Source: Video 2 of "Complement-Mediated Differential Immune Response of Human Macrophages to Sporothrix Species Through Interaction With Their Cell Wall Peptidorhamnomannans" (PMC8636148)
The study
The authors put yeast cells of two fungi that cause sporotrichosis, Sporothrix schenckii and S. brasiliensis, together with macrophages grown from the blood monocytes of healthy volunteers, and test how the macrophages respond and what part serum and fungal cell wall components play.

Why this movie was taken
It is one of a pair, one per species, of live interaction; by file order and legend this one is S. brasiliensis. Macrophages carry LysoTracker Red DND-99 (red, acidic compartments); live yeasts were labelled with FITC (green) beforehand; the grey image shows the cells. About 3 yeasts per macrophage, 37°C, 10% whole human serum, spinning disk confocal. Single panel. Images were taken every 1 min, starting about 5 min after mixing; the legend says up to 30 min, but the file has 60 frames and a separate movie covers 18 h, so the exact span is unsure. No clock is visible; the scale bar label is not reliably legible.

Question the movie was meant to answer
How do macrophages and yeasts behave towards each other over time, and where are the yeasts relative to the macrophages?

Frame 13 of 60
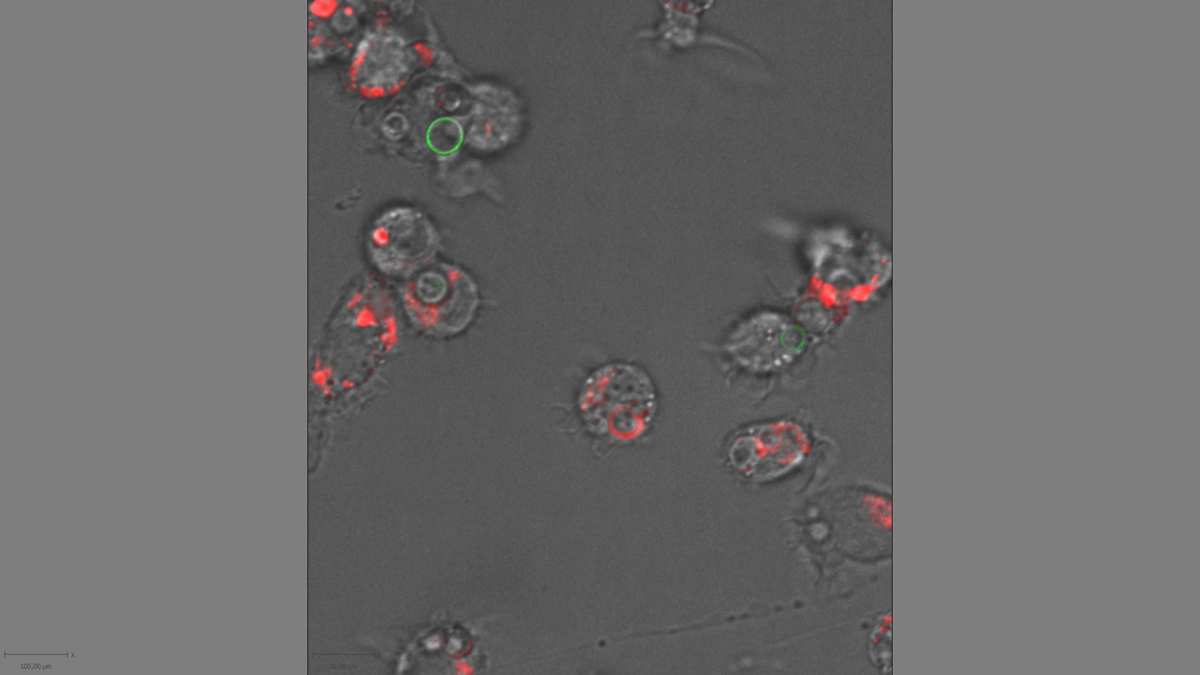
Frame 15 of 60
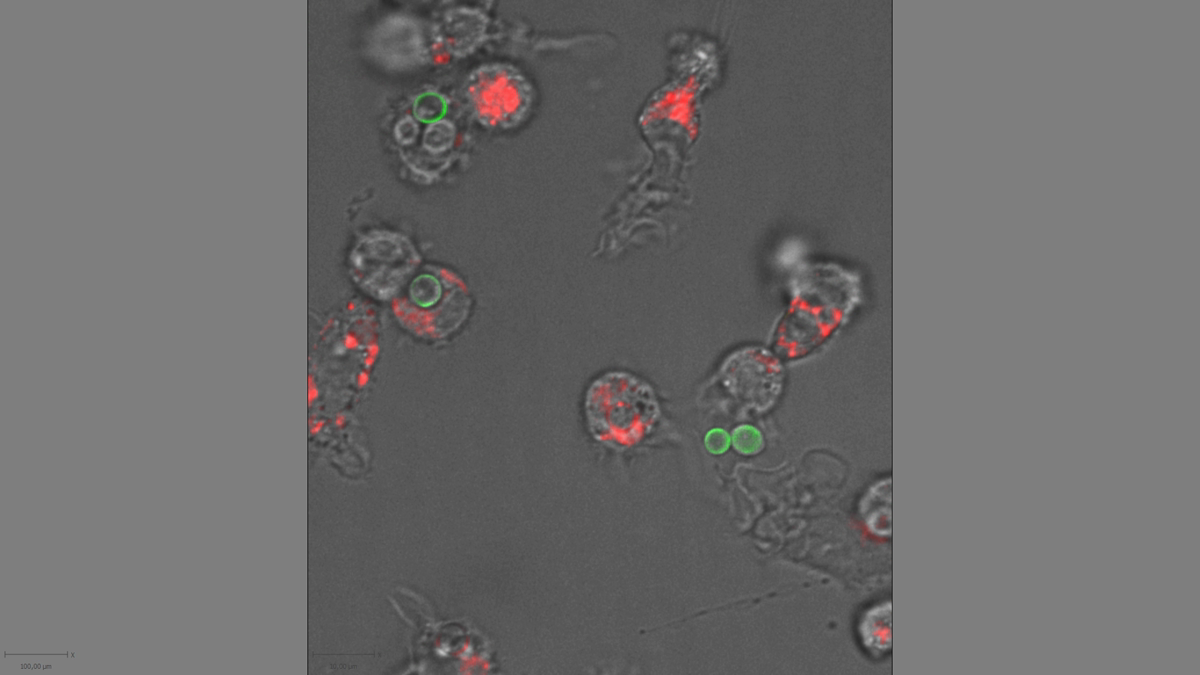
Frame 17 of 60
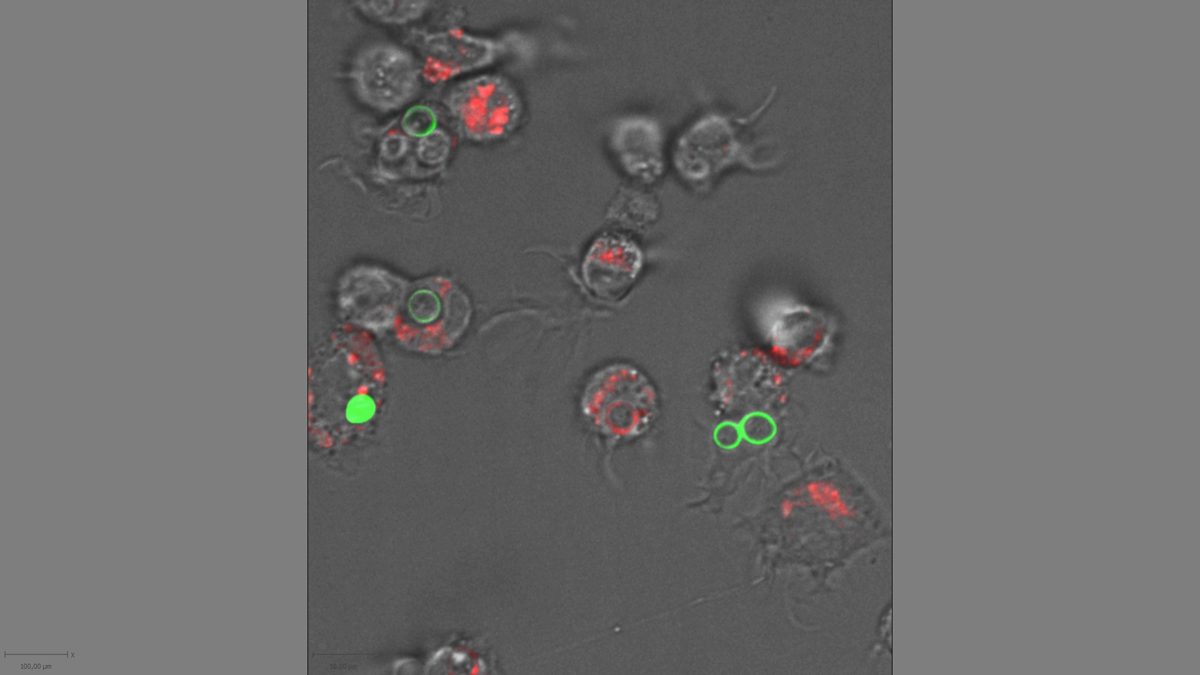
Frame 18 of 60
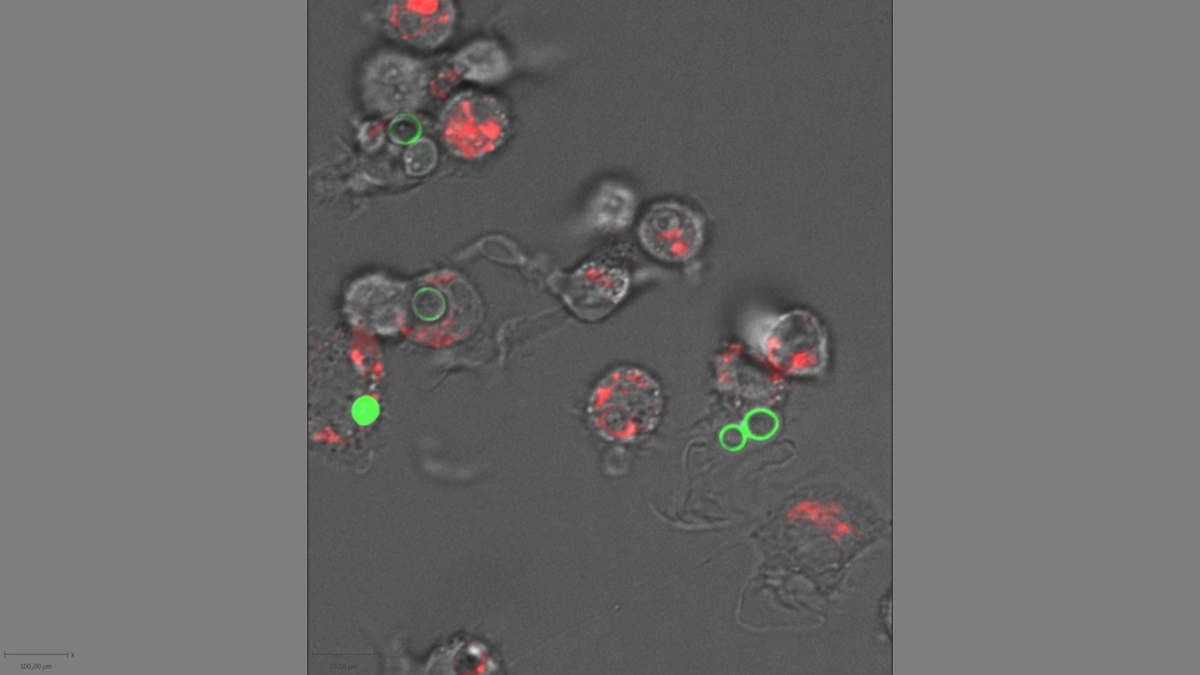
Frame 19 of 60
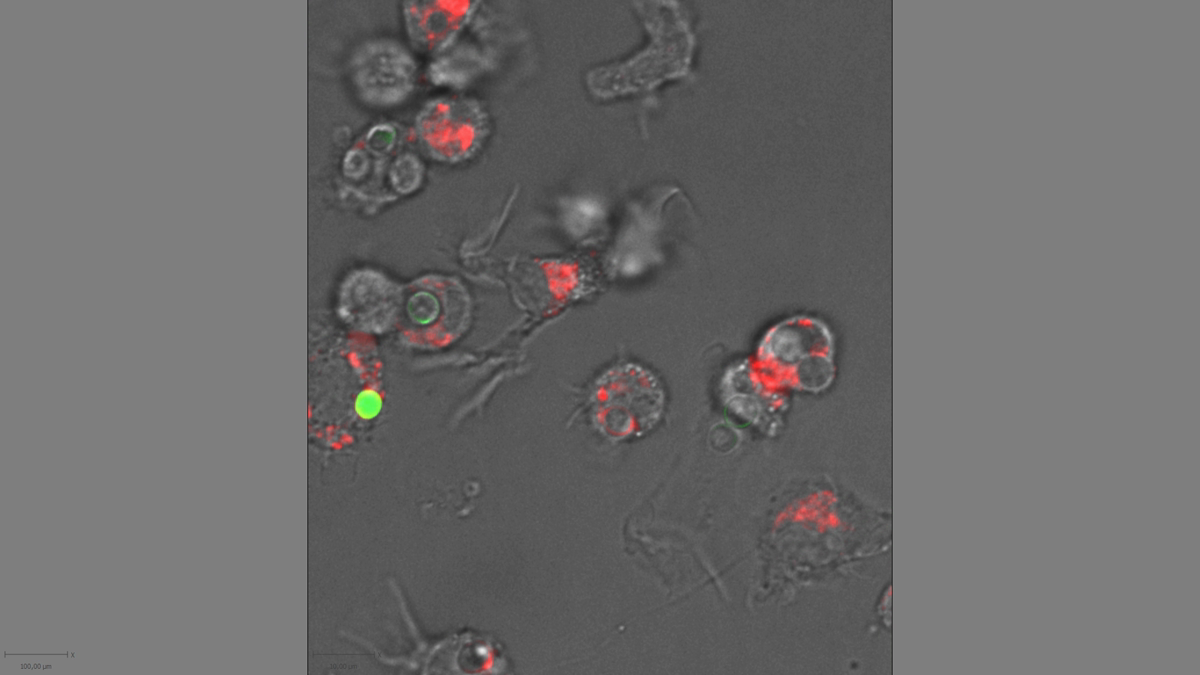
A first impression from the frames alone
LysoTracker rim around a body is lost and replaced by a long-lived acidic bar at one side. Seen: a nearly closed rim surrounds the body at frames 12-18. From about frame 27 it is reduced to a short bright bar or crescent at one pole. The bar stays at about the same place for some 20 frames while the body's wall remains visible, often without a rim. Known: maturing phagosomes usually gain acidity. Inference: the phagosome may have lost acidity or shed acidic membrane into one docked lysosome or tubule, perhaps through membrane damage or fungal interference. The long persistence is hard to explain by a single focus jump, but a stable tilt of the compartment could do it. This cell briefly showed FITC bodies at frame 2, so a yeast is plausible but unproven.

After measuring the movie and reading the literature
Acid rim fades; bar probably between two bodies
In one macrophage the acid-dye ring around a swallowed round body fades over about 20 frames while a bright bar of dye stays at one side, probably in the gap between that body and a second one, and the movie cannot show whether acidity was really lost.

The test that would decide this, a z-stack with a membrane marker and a pH probe, does not exist, and everything below concerns one cell in one plane.

A macrophage normally acidifies the compartment around a swallowed yeast, and LysoTracker draws a red ring. In the central macrophage this ring fades and a bright red bar remains at one side. The first reader saw this correctly. The median rim falls from 82 grey levels (frames 12-18) to 52 (19-25) and about 17 after frame 27. In sharpness-matched frames, 14 early and 15 late values do not overlap. A neighbouring macrophage becomes redder meanwhile, so bleaching does not explain it. The loss is incomplete: faint rim returns at frames 31 and 45.

The reader took the bar for a lysosome or tubule beside a single body. A second round disc, dark in red, lies on its far side. A fixed test finds the disc's far rim in 10 of 23 frames and a narrow waist in the bar, as between two spheres, in 11 of 23. All those hits fall in frames 32-49; none occurs in frames 27-31, just when the bar appears. That counts against the gap reading and keeps it at about 0.6. In its favour, two discs with red between them are visible at frames 6-8, two touching FITC blobs at frame 2, and by frames 53-58 the bar is the boundary with a second, red-filled compartment. In the companion S. schenckii movie, bars beside or between yeasts are seen in 2 macrophages, while other cells show clumps.

Why the ring fades is untested. While still closed it narrows from about 6 to 4-4.5 pixels and loses half or more of its signal, which fits a thinning fluid layer, though this is near the blur limit and late widths do not fall further. Rotation may contribute, since the bar brightens abruptly at frames 26-27 and the second disc comes and goes. True loss of acidity remains possible: LysoTracker mixes amount and acidity. The second body has no clear wall and may be a vacuole.

The source paper's passages and Figures 1, 2, 3 and 7 do not analyse acidity. The nearest known work shows Cryptococcus phagosomes gaining and then losing acidity. What is left as new is a Sporothrix example with an unusual bar, once, with no repeat of the fading. Interest is low.

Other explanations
1. Stable rotation or tilt (about 0.25). For: abrupt bar at 26-27; no second disc in 27-31 and none noted by eye in about 11-26. Against: the rim declines gradually before that, and is low in sharp frames. It can act together with the gap reading, so these probabilities overlap.
2. True loss of acidity by leak or fungal action, with a separate acidic compartment alongside (about 0.25). For: about fivefold rim loss at matched sharpness; far half near 0-4 in most late frames; this cell's red falls while a neighbour's rises. Against: the adjoining bar stays bright for over 30 frames and faint rim persists in some frames. No pH or damage reporter.
3. Docked lysosome or shed tubule (about 0.15, raised because frames 27-31 show a bar with no second disc). For: discrete and long-lived. Against: second disc in 10 of 18 later frames, waist in 11 of 18.
4. Bleaching, saturation or scaling (under 0.05). Against: a neighbour brightens and few pixels saturate.
5. Early and late bodies differ (about 0.1). Followed by eye at each minute with similar size and central dot, but centres were set by hand, 36, 41, 42, 51, 52 were not fitted, and position jumps near frames 22-23.

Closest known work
Nearest: PMC9538179 (opened, passages). Live pHrodo imaging of Cryptococcus in human THP-1 cells; some phagosomes acidify and then lose acidification (7 events, 16.7%), with permeabilisation in a separate assay. Same: acid signal gained then lost. Differs: pH dye on the yeast, other fungus, many events, no bar. What is left as new: the Sporothrix example and the bar geometry, in one cell.
PMC6199499 (opened, passages; commentary on Westman 2018, itself not opened): Candida phagosomes neutralise when hyphae break the membrane. The body here is not seen to filament.
PMC2796722 (opened, passages): Dictyostelium removes V-ATPase from yeast phagosomes by vesicles or one large separating vacuole, before or after exocytosis.
PMC4324242 and PMC9589029 (opened, passages): LysoTracker halos around fungi, timing of gain; dye penetrates dead Candida, a possible parallel to the filled disc. No loss-to-bar in the passages read.
PMC9203271 (not opened, abstract only): macropinosome shrinkage by ion efflux.

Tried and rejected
Focus as sole cause: rejected by matched frames. Bleaching: rejected. Isolated lysosome or tubule: weakened but not excluded, since 0 of 5 frames 27-31 show a second disc. A 9-direction fan test gives far-rim hits in 22 of 23 frames but has no control for stray red spots, so it is not used as evidence. FITC identification later: impossible, seen only at frame 2. Late rim width: unreliable. First Video 1 crops missed the cells, redone. Ten searches found no direct match.

